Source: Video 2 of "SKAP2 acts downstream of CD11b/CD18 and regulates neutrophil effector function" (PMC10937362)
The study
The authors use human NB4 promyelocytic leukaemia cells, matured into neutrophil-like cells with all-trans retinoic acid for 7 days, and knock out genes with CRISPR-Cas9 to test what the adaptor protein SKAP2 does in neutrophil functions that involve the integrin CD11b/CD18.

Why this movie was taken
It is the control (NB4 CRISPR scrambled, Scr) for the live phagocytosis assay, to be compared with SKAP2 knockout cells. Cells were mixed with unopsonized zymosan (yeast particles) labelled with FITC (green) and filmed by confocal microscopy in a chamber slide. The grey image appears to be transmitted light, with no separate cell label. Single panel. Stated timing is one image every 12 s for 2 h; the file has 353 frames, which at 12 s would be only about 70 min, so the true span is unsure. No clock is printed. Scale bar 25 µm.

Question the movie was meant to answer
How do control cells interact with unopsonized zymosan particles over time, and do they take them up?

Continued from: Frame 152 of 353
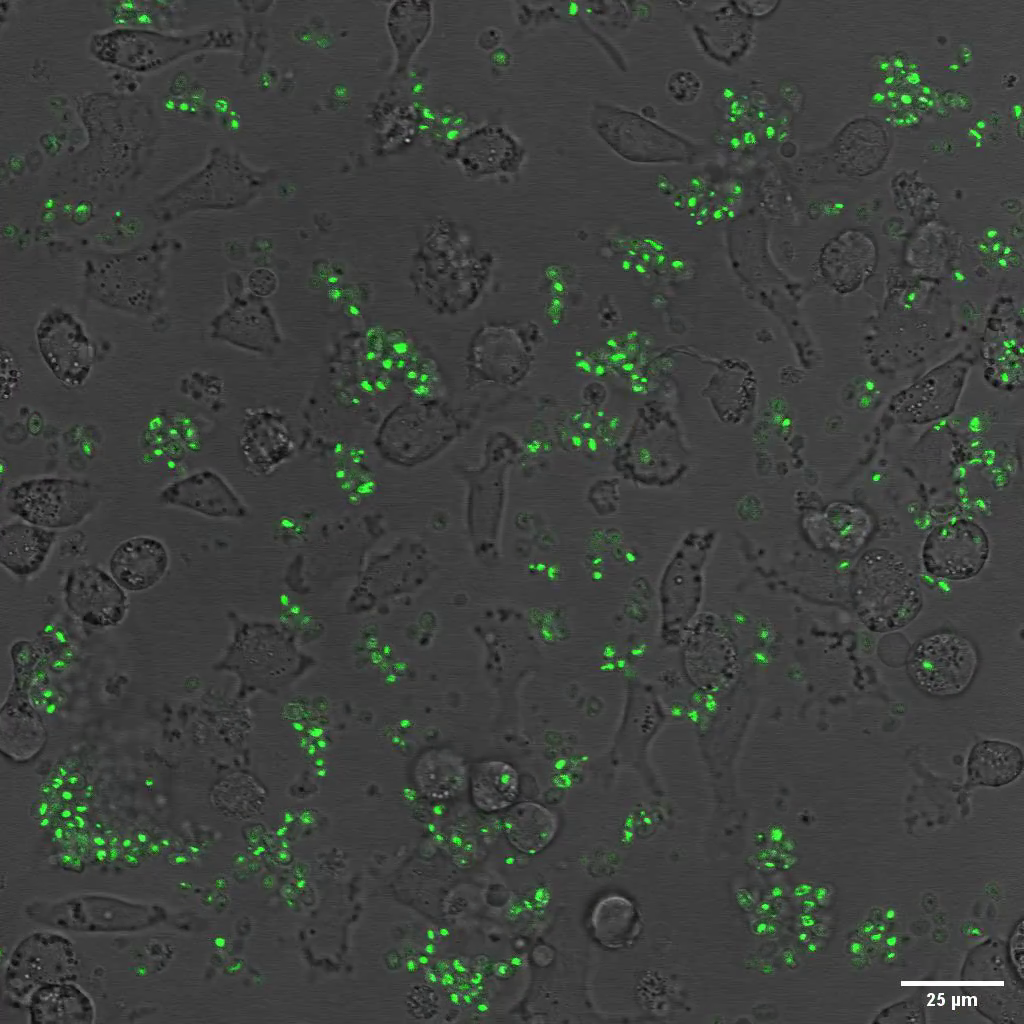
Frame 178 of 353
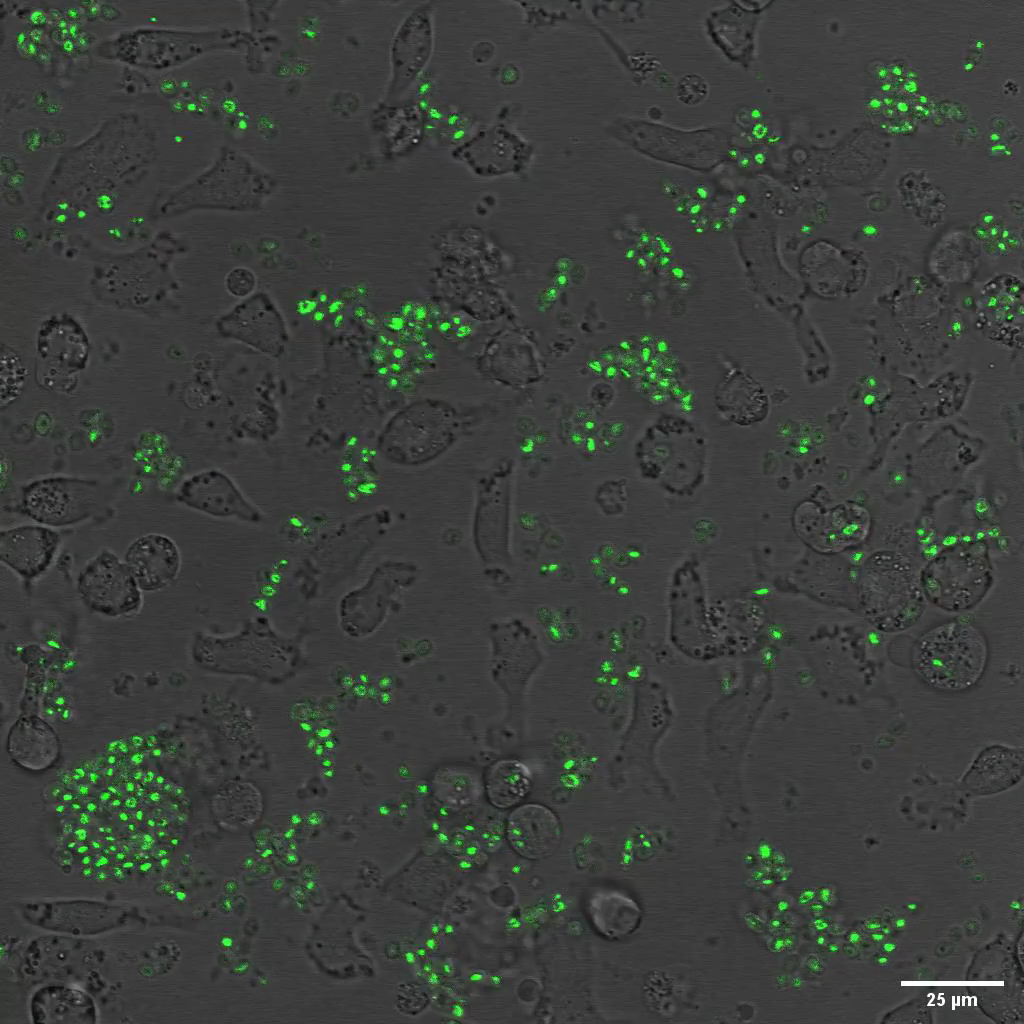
The cells that kept zymosan through earlier movements largely still do, which favours engulfment or firm binding. The crowded group's upper round cell shows two bright FITC spots within a lobed outline, and its lowest cell keeps one. The granular cell above this group, at the field's edge, shifts about 9 µm with several spots still within its outline, as it has had since entering the field, so it joins the better candidates. The oval cell draws clear of its clump and rounds up, but its spot has faded to almost nothing since about frame 161 while the clump stays bright; focus or fading of the dye could explain that. The right-hand neighbour flattens while particles line its upper rim, still looking like attachment rather than closed cups.

The large aggregate returns within a single frame, near frame 160, as a packed disc about 25–30 µm wide and stays so. Such a sudden return confirms that it had moved out of the focal plane and had not been dismantled. It is too large for one cell to engulf whole.

The strand to the central clump is gone and its cell is compact, without clear spots: it probably let go. Elsewhere, an elongated cell bends around a granular neighbour; contact or overlap explains this as well as engulfment.

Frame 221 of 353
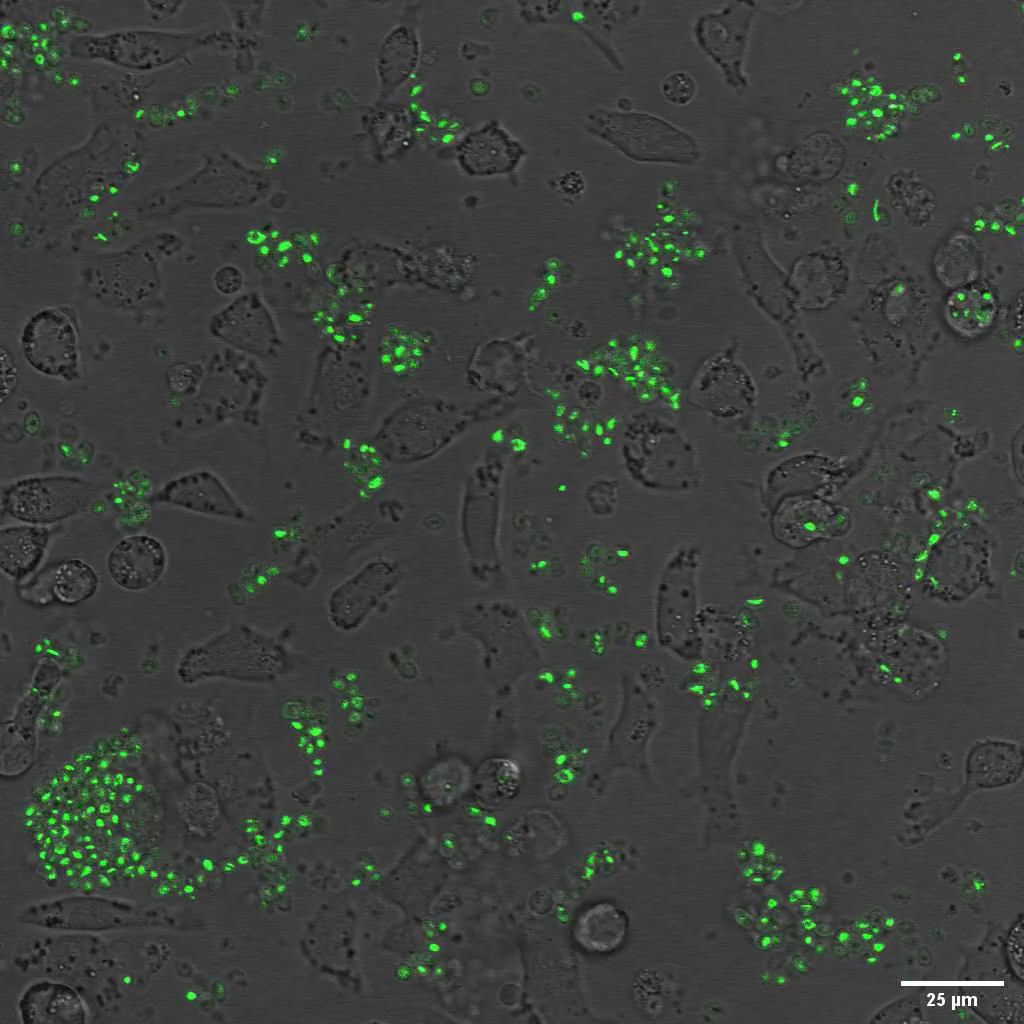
Held zymosan is staying with cells as they move and change shape, which fits engulfment or very firm binding. The granular cell above the crowded group shifts about 8 µm early on, then rounds up with several FITC-bright spots still within its outline. The group's lowest cell moves about 10 µm and flattens with spots in view. Its upper round cell shows three or four spots around frames 182–206 and at least one at the end. Their right-hand neighbour still has particles along its rim, so attachment has not visibly become uptake there. The oval cell flattens and shows no spot, so its case rests on earlier frames.

The central clump is drawn into a chain within about seven frames, then settles as separate groups. Cells pulling or pushing beneath it could do this, but drift remains possible. The large aggregate deforms and slides, mostly intact.

The bent elongated cell straightens beside its granular neighbour, and the granular mass above the central clump now has a distinct elongated cell alongside it. Both favour contact or overlap over engulfment of dying cells.

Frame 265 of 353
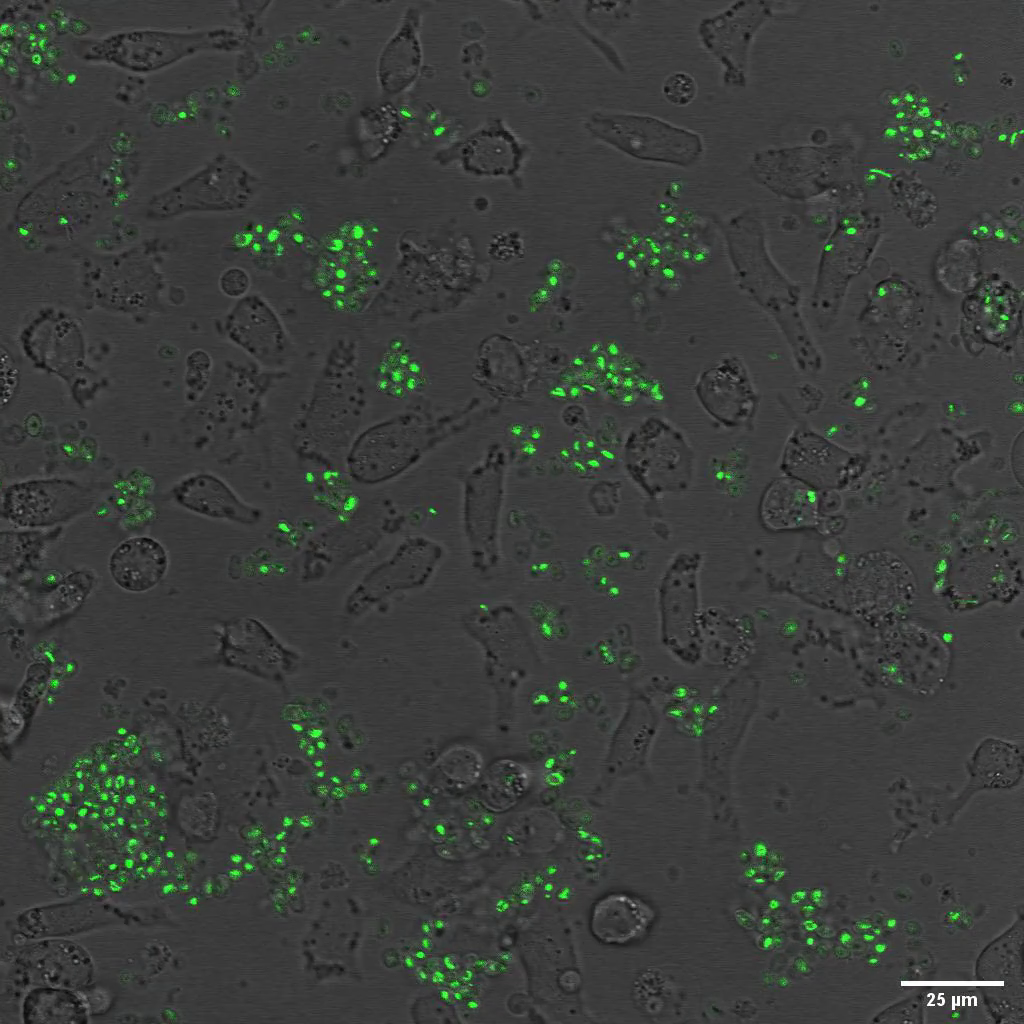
Some control cells keep their zymosan through another round of reshaping, while loose clumps nearby are still being moved rather than eaten. The granular cell above the crowded group flattens and shifts about 5 µm, yet several FITC-bright particles stay within its outline, so it remains a strong case for engulfment or very firm binding. The group's upper round cell keeps a bright spot, now close to its rim, and the lowest cell keeps one dimly. Their right-hand neighbour now has blurred particles across its upper part as well as its rim, so they may simply lie on top of it. Above this group, an elongated cell has two or three spots near one end from about frame 245, a new but unconfirmed candidate.

Beside the central clump, a broad-fronted cell and a small clump ahead of it each shift about 8–10 µm the same way. A second, very flat cell touches that clump first, at about frames 240–246, as it begins to move, so either cell may have pushed it; neither keeps it. Below the centre, a group enlarges abruptly and stays, through arrival or refocusing. The large aggregate changes shape but remains mostly undismantled.

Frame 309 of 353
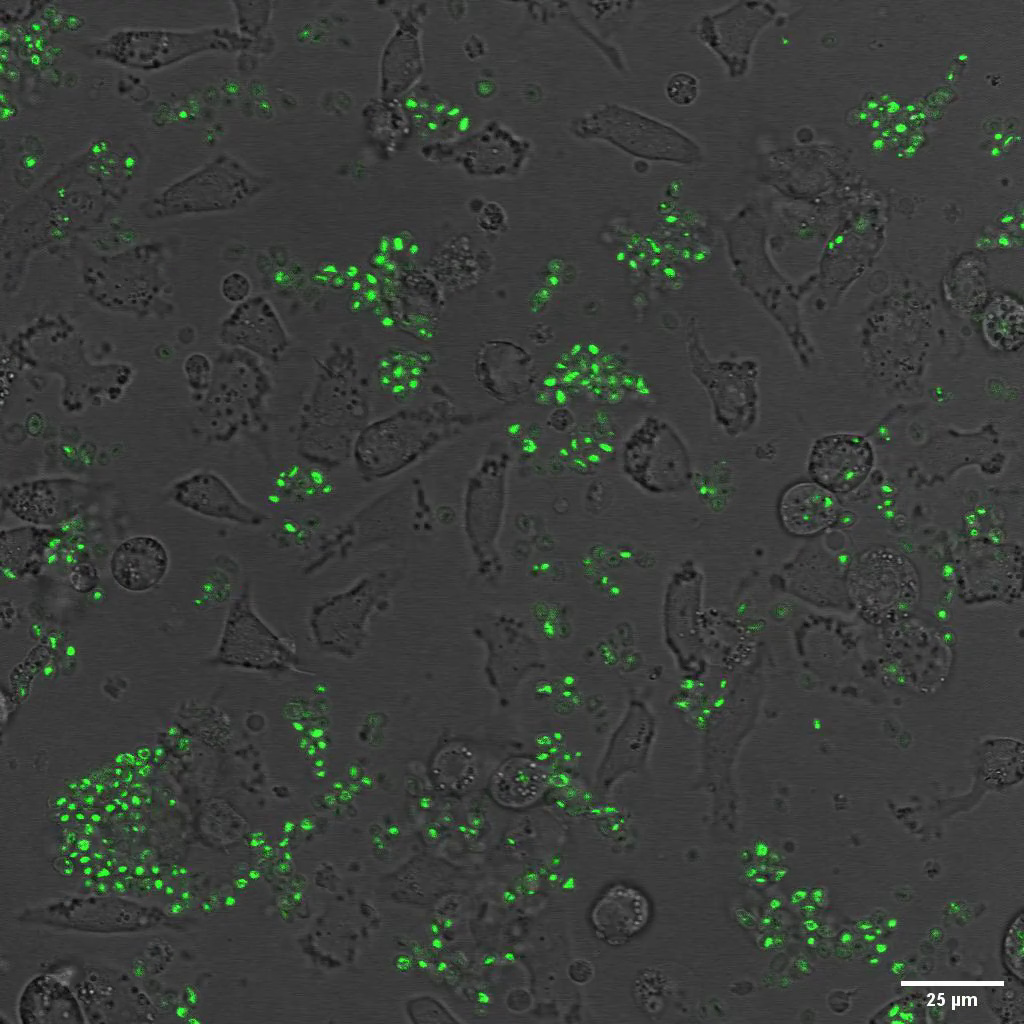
Rounding up brings zymosan into clearer view in some cells, which fits the idea that spreading can hide held particles. The crowded group's upper round cell and the cell pressed against it from above, flat and angular earlier, become nearly spherical by about frame 294. The lower shows several FITC-bright spots and the upper at least two, having shown none clearly at frame 265. New uptake is also possible, as is overlap above or below. The middle of the three adjoining cells keeps a spot as it rounds. The granular cell at the edge shows several spots until about frame 304, then only faint ones for the last few frames as it contracts and rounds, so rounding does not always help and a change of focus is likelier than loss. The group's right-hand neighbour has lost the blurred particles over its body while others sit along its rim, supporting surface attachment.

Elsewhere, a granular cell pushes into a clump and leaves its particles in an arc around itself. A flat cell touches a mobile particle band near frame 287, but the band has moved off by frame 294. The large aggregate remains mostly undismantled.

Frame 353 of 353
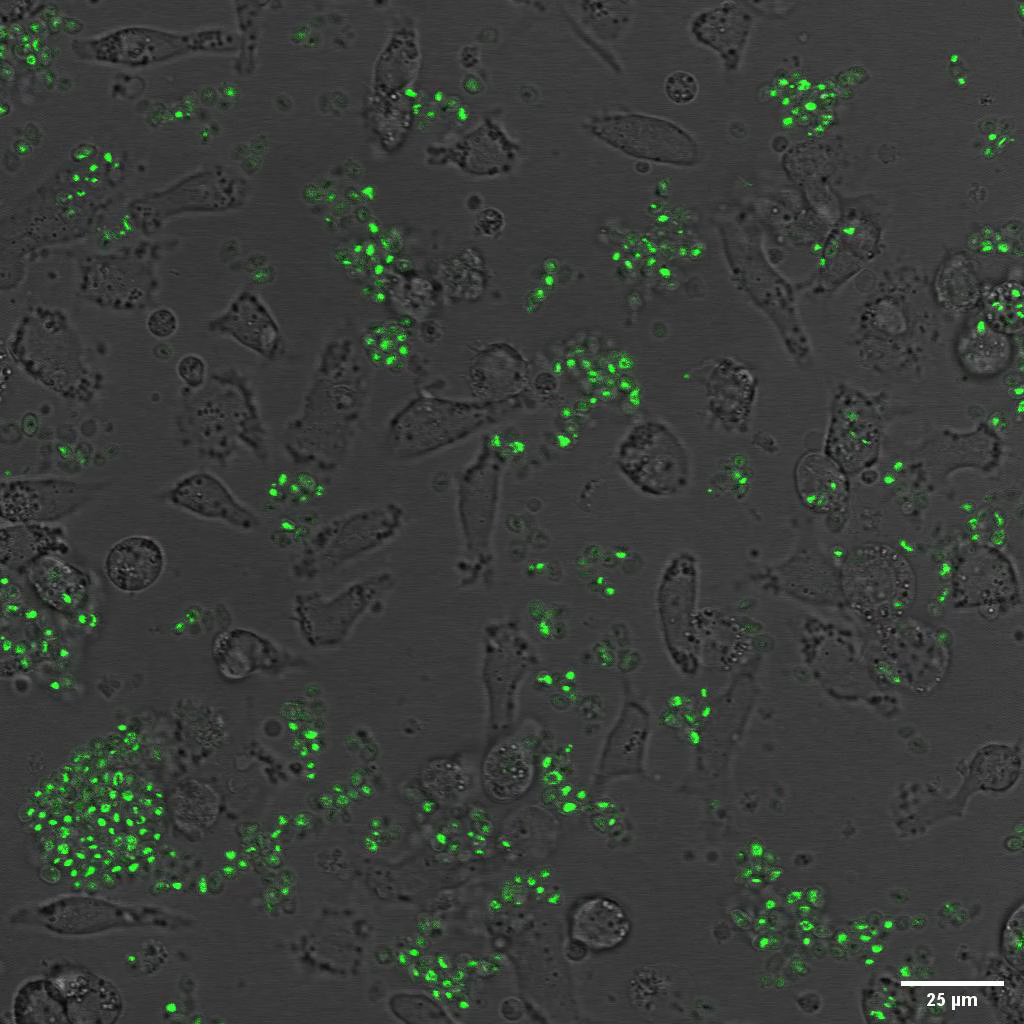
By the end, some control cells probably contain zymosan, while many contacts still end in release. The granular cell at the edge above the crowded group shows many FITC-bright particles within its outline again within a few frames, by about frame 312, and mostly keeps them as it stretches and rounds, so focus or rotation had hidden them. Below it, the paired cells show only faint spots while round at frames 333–343, then bright ones again as they become angular and oval, so visibility does not simply follow cell shape. The group's lowest cell keeps its dimmer cluster. Persistence through reshaping favours engulfment, but firm surface binding remains possible, as no uptake is seen from start to finish here.

The triangular cell above the large aggregate shows contact without capture: it stretches to a clump by frame 331, retracts and flattens by 338, touches a smaller group at 346, then rounds up without visible load. Its actin machinery probes quickly, but binding probably fails to trigger a lasting cup. The aggregate packs into a disc and stays essentially intact. Any SKAP2 effect needs comparison with the knockout.

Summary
NB4 neutrophil-like cells met zymosan with no added opsonin, so capture probably depended on Dectin-1 and the lectin site of CD11b/CD18 signalling to actin. Times assume 12 s per frame and would be about 1.7 times longer if the file spans 2 h. At the start, many cells were round and zymosan was mostly outside them. By frame 34 (about 7 min) many had flattened or polarised, and some crawled at roughly 10–20 µm/min, while particles settled among them. Many contacts ended in release, with clumps pushed aside or split. From frames 22–34 (4–7 min) a few cells gained FITC-bright particles within their outlines, including a touching pair's lower cell that reached out and closed over two. By frame 96 (19 min) several others had them. At frames 105–113 (21–23 min) one round cell drew out to a particle, enclosed it and carried it inward. Some spots later faded where they lay: the paired cell's by frame 133 (26 min), the oval cell's by about 161 (32 min). The crowded group's lowest cell, apart from brief loss of focus, and a granular cell at the edge still showed theirs at the end (70 min). The largest aggregate moved and repacked but was not dismantled.

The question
The movie partly answers it. Control cells touch zymosan readily, but many contacts are brief (frames 14–34, 331–353). A minority probably take particles up. The best evidence is the round cell at frames 105–113, where a rim particle passes inside a closed outline in about four frames and moves about 5 µm inward. Supporting cases are the touching pair's lower cell (reaching at 29–36, two spots in a smooth round area at 67–99), the lowest cell from about frame 34 onward, and the granular edge cell from about frame 85. The cup itself is not resolved, and a single focal plane cannot fully separate internal particles from those bound above or below. Uptake frequency and SKAP2's role cannot be judged without the knockout, and the control label itself is not fully certain.

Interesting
Motile cells often push clumps ahead or split them without keeping particles (frames 65, 76, 265). Binding may be too weak to stop a loose clump sliding. I am moderately sure, since drift also moves clumps. Compare tethered with loose particles, with and without a CD11b-blocking antibody.

Cells do not gather around the largest aggregate, even at frame 353. Primary neutrophils can swarm toward fungal targets too large to engulf, using leukotriene B4 (PMC9576560); these cells may lack that relay. I am fairly sure there is no obvious gathering here, but unsure why. Track cells and measure or add leukotriene B4.

Held spots can fade in place while zymosan outside stays bright (frames 105–130 and 137–161). Focus, acid or bleaching of FITC could each do this. In primary human neutrophils the phagosome turns alkaline, to about pH 9, and myeloperoxidase has been proposed to bleach fluorescein (PMC4401748), so acid is not the only candidate. Confidence in the cause is low. Use z-stacks, membrane and CD11b labels, trypan blue quenching of external FITC, an oxidase or myeloperoxidase inhibitor, and a pH-insensitive second dye.

